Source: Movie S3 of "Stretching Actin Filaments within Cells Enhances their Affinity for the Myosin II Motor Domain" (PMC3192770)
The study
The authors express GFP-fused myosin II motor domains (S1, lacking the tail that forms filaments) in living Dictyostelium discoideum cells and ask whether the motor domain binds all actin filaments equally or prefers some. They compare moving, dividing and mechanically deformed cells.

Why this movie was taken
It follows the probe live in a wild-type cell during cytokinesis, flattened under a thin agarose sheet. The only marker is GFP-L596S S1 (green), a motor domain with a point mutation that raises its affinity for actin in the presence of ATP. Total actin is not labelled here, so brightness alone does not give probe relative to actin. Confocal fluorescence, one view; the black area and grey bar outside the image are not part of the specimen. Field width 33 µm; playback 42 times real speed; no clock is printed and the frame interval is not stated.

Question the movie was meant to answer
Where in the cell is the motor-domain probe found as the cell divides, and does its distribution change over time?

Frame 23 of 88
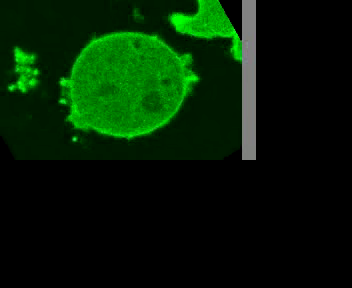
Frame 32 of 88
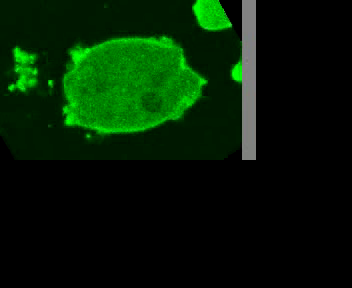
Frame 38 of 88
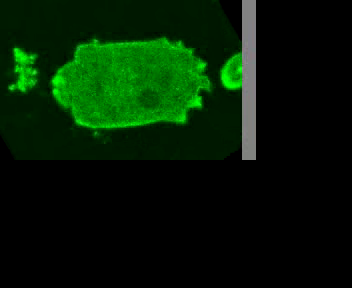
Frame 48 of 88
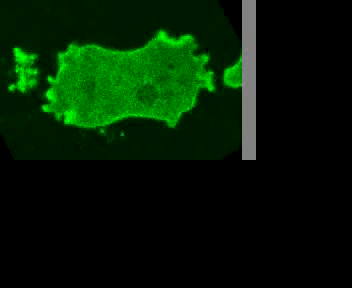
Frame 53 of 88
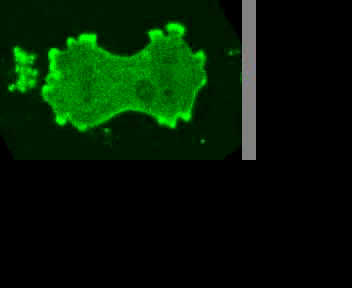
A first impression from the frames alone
A speck beside the cell travels toward the forming furrow, then stops. The frames show a small probe-bright speck lying almost still next to a polar corner until about frame 20. It then moves along the outside of the flank toward the equator through elongation and early furrowing, covering roughly 5 µm. It stops at about frames 58-60, once the flank has curved away from it, and stays put to the end. The spiky bright body elsewhere barely shifts over the same period, so field drift does not explain the movement. The polar corner does not sweep along behind the speck, so simple pushing fits poorly. Particles on the surface of dividing cells are known to be carried toward the furrow by cortical flow. By inference, the speck may be tethered to the cell surface, or dragged through the thin layer under the agarose, and so report equatorward surface flow that starts before the furrow is visible. Nothing in the notes describes this.

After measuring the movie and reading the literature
Bit of debris carried toward a dividing cell's waist
In one movie, one small fluorescent scrap beside a dividing amoeba moves about 5 µm along its side toward the waist and then stops; what moves it could not be settled, because loose scraps drift the same way, but the likeliest cause is the already described carriage of attached particles toward the cleavage furrow.

The cause of this movement could not be established. Attachment to the cell cannot be resolved, no particle sits on the opposite side to test direction, and the loose-particle control came out against the reader: five of five free specks, and 14 of their 16 steps, also go left to right.

What is seen is one object beside one dividing cell. It is a two-part scrap, a bright dot and a dim patch, visible in all 88 frames. It hardly moves until about frame 20, travels 4.9 µm along the lower flank by frame 60, then stays put with a jitter below half a pixel per axis. The spiky body shifts by only about 2 pixels, so the stage did not move. The scrap stops about 2 µm short of the equator.

Some features suggest contact with the cell. A corner spike reaches the scrap at frames 19-20, as movement begins; the dim patch swings round to lie along the flank ahead of the dot; and the scrap stops as the furrowing flank moves off. It creeps by at most 5 pixels per frame, while the loose specks average 24 to 64 and carry on past the equator. So free drift alone does not explain it.

Other measurements speak against a simple contact rule. Speed is highest at a gap of about 1 µm, not at the smallest gap. The correlation between speed and gap is not significant once slow trends are allowed for, and nearly vanishes within the moving phase. A touch at frame 79 did not restart movement. Cortical brightness beside the scrap gave no clear displacement, though the synthetic control shows that this test was weak.

The source paper uses this movie only to show probe at the equator and poles; no passage searched and no figure opened follows a particle to a furrow. None of four other movies offers a comparable case. The nearest paper opened reports that beads and dead cells attached to dividing Dictyostelium always moved to the furrow, attributed to cortical flow. Another found that surface beads stayed still in detached, non-dividing cells while the cortex flowed, so a particle alone is a poor flow meter.

Verdict: the observation is confirmed in this single object. Surface carriage is the likeliest reading at about 45%, but drag by fluid or agarose is close behind at about 37%, and pushing at about 16%. If it is carriage, it is already known; little is left as new, and interest is low.

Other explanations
Drag by fluid or agarose beside the retreating flank, with or without background left-to-right flow: about 37%. For: 5 of 5 free tracks and 14 of 16 steps rightward, meeting the reader's own refutation test in direction. Against: free specks average 24-64 px per frame within a track and continue past the equator and after f60, whereas this object moves at most 5 px in a frame and stops, so it must also be partly stuck. Five sparse hand-linked tracks are not a flow map.
Pushing by the polar corner or ruffles: about 16%. For: the spike reaches it at onset. Against: through f27-50 the corner stays behind the object; the f79 touch did nothing.
Stage drift or replacement of one speck by another: under 2%.

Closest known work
PMC6562445 (opened, passages read; its figure not seen): in Dictyostelium, polystyrene beads and fixed cells attached to dividing cells always moved toward the furrow, attributed to cortical flow. Same: organism, stage, direction, passive particle outside the cell. Differs: beads deliberately attached; here one piece of debris of unproven attachment that stops about 2 µm short and stays on the substrate. Left as new: nothing established; at most the timing and the drop-off in one object.
PMC12849310 (opened, passages read): in detached, non-dividing cells, surface beads did not move despite actomyosin flow, so beads do not always report flow.
PMC5636814 and PMC7156592 (search openings only): membrane turnover and surface area in agar-overlaid cells.
Yumura 2001 (J Cell Biol) on cortical flow is known only as a reference in PMC6562445; a title search did not return it.

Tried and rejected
The first crops missed the image area; no conclusion drawn. The first spot search looked only below y=150 and picked up the grey bar; replaced by a check. The cell mask of a check merged neighbouring bodies and absorbed the speck at f34-49, so gaps come from the per-column flank edge. The naive p value of a check is withdrawn: with circular shifts the speed-gap relation is not significant. Cortical texture correlation was inconclusive. No speed in µm/min: the frame interval is not stated and the original file was not available to read a frame rate. Stage drift and identity swaps rejected.

